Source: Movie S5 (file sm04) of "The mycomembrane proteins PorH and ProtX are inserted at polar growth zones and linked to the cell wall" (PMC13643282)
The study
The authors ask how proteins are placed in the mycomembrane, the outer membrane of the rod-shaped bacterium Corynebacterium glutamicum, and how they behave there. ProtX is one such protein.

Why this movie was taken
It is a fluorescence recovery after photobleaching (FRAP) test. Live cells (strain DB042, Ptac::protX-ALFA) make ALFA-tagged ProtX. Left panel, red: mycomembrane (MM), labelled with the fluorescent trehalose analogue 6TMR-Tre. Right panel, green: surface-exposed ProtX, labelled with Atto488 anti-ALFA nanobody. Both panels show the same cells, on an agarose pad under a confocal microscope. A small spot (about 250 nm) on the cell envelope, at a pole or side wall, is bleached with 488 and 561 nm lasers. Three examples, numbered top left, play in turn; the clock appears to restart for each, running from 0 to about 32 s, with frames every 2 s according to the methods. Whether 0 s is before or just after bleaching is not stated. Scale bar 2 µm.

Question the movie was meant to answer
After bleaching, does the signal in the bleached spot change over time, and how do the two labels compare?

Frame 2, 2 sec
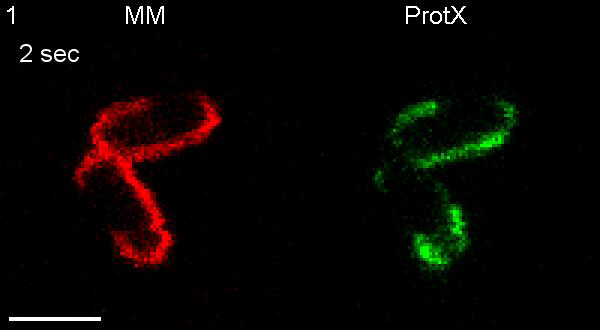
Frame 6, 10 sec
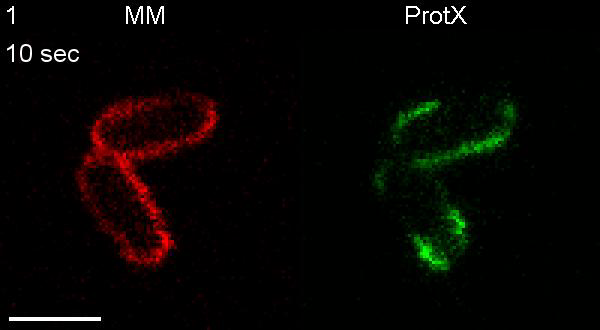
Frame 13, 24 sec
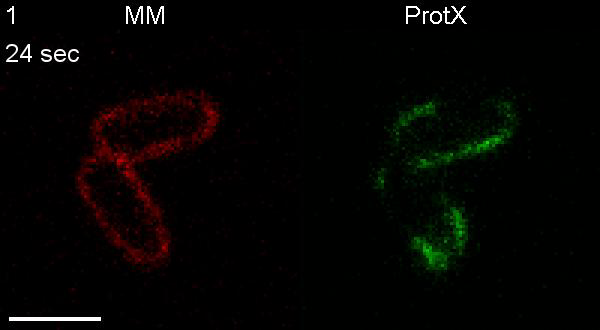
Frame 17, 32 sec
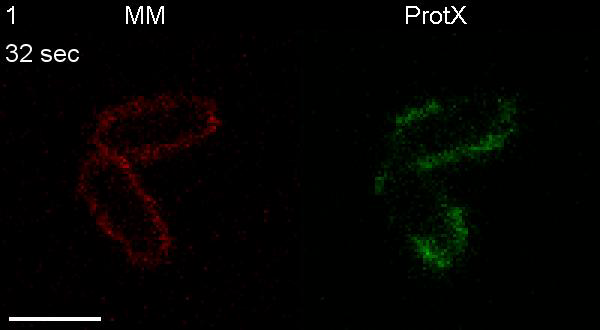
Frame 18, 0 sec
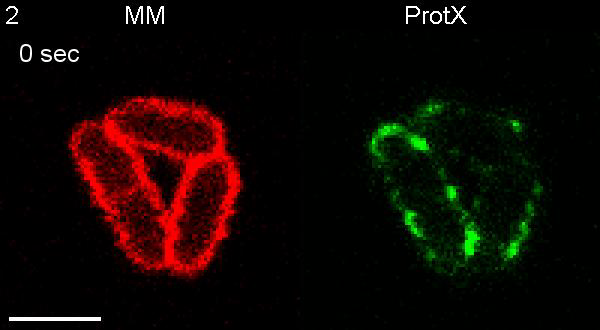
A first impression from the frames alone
ProtX stays fixed for 30 s in a mycomembrane whose labelled lipid flows around the cell. The frames show that lipid re-enters and closes the gaps (by about 10 s in example 1, 8-18 s in example 2, 10-14 s in example 3). The ProtX gaps stay dark and the remnants keep their edges to 32 s. Small isolated remnants, such as the patch beside the sister contact in example 1, persist as separate patches. Other work reports that ProtX carries a covalent mycolate, so a purely lipid-like anchor should move with the lipid. Inference: another constraint holds it, such as wall attachment, crowding or a stable assembly. This is the result the movie was designed to test, but its cause is not explained.

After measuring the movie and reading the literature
ProtX stays put while membrane lipid flows
In all seven bleached stretches of the outer envelope of Corynebacterium glutamicum, at most a few to ten per cent of the protein ProtX could have come back within 30 seconds, while labelled lipid passed half recovery in six of the seven; the paper already states, plots and explains this by attachment to the cell wall.

Corynebacterium glutamicum wears an outer membrane of mycolic-acid lipids over its cell wall. The movie bleaches short stretches of this envelope and asks whether trehalose-linked lipid and the protein ProtX flow back.

What cannot be tested comes first: the cause. No movie disrupts the wall, mutates the ProtX lipid site, fixes the cells or follows an unanchored surface protein.

The observation holds. In seven bleached stretches from three examples, lipid falls to 5–14% and passes half of its starting level at 10–16 s in six of seven. The seventh, a pole in example 2, levels off near 40–50%; its raw signal ends near that of its own cell's walls, suggesting a small local pool. 'Closed by about 10 s' overstates recovery. ProtX falls to 3–9%, and raw signal rises in none of the seven gaps. The surviving pattern hardly changes (correlation 0.91–0.93, lipid 0.71–0.75).

Some measurements lean the other way. After correction for imaging loss, ProtX creeps up in all seven gaps, by 2–8 percentage points over 30 s. The gaps are by then as dim as the cell interior, so background over a fading reference explains this at least as well as slow return. Adding artificial recovery to the data shows that a mobile fraction above about 5% (10% in one gap) would have been seen; less would not. Two intermediate edge fits were broad or shifted but reversed later.

With the same measurement, PorH and peptidoglycan stay low while lipid recovers, in three of three examples, though PorH also creeps up slightly. In one ProtX dilution field, ProtX stays patchy for hours and lipid stays even.

The paper reports this. SI Fig. S8 shows example 1 of this movie and plots lipid reaching about 70% and ProtX about 7%. The cause is also addressed: ProtX stays with boiled, detergent-extracted sacculi until lysozyme is added. Acid release and loss with arabinogalactan inhibitors were shown for PorH only. Main Figs 4 and 5 could not be viewed.

The reader's list of constraints is reasonable but cannot be narrowed from the movie. E. coli OmpA stays immobile without its wall-binding domain, so immobility alone is weak evidence for anchoring. The premise that lipid anchors should move with the lipid also needs care, since part of the mycolate layer is bound to arabinogalactan.

Verdict: real and well measured, and the paper's own headline. Nothing new remains beyond a limit on the mobile fraction and labelling mismatches.

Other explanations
1. Crowding, large assemblies or islands: E. coli OmpA is immobile even without its peptidoglycan-binding domain, so immobility alone does not show anchoring. Against: lipid flows here, and ProtX is in mAGP. About 0.18 as main cause.
2. ProtX's mycolate held among arabinogalactan-bound mycolates rather than a bond to wall sugar: the dye reports free trehalose lipid, so it does not test this layer. Against: survives boiling in detergent. About 0.07.
3. Nanobody or tag effect: no unanchored tagged control. About 0.02.
4. Focus, bleed-through, scaling: remnants stay sharp; red refills where green does not; dilution without bleaching agrees. About 0.01.
5. A small or slow mobile fraction (under about 5–10%): not excluded; it would qualify 'stays fixed', not overturn it.

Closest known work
PMC13643282 (source, opened): same movie, curve and explanation; nothing is left as new except the mobile-fraction limit and labelling mismatches. PMC12632848 (2025 preprint, passages opened): same ProtX conclusion. PMC3637615 (passages opened): E. coli OmpA does not recover, with or without its wall-binding domain; different membrane. PMC11912417 (passages opened): E. coli OmpF and LPS both immobile over 2 min; in C. glutamicum the lipid moves. PMC5310785 (passages opened): ProtX mycoloylation, no mobility found in the passages read. The paper's ref. 55 on mobile trehalose lipid did not turn up in the searches.

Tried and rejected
Saturation, duplicates and imaging loss; drift; bleed-through. A first crop cut off cell tops and was redone. Edge fits: 1 of 7 discarded for ProtX, most MM fits unusable once filled. Slow ProtX recovery: normalised rise in 7 of 7, raw rise in 0 of 7. Lipid barrier at one pole in example 2: looks like a small pool. Independent FRAP of mycomembrane proteins: searches found only this paper and its preprint.

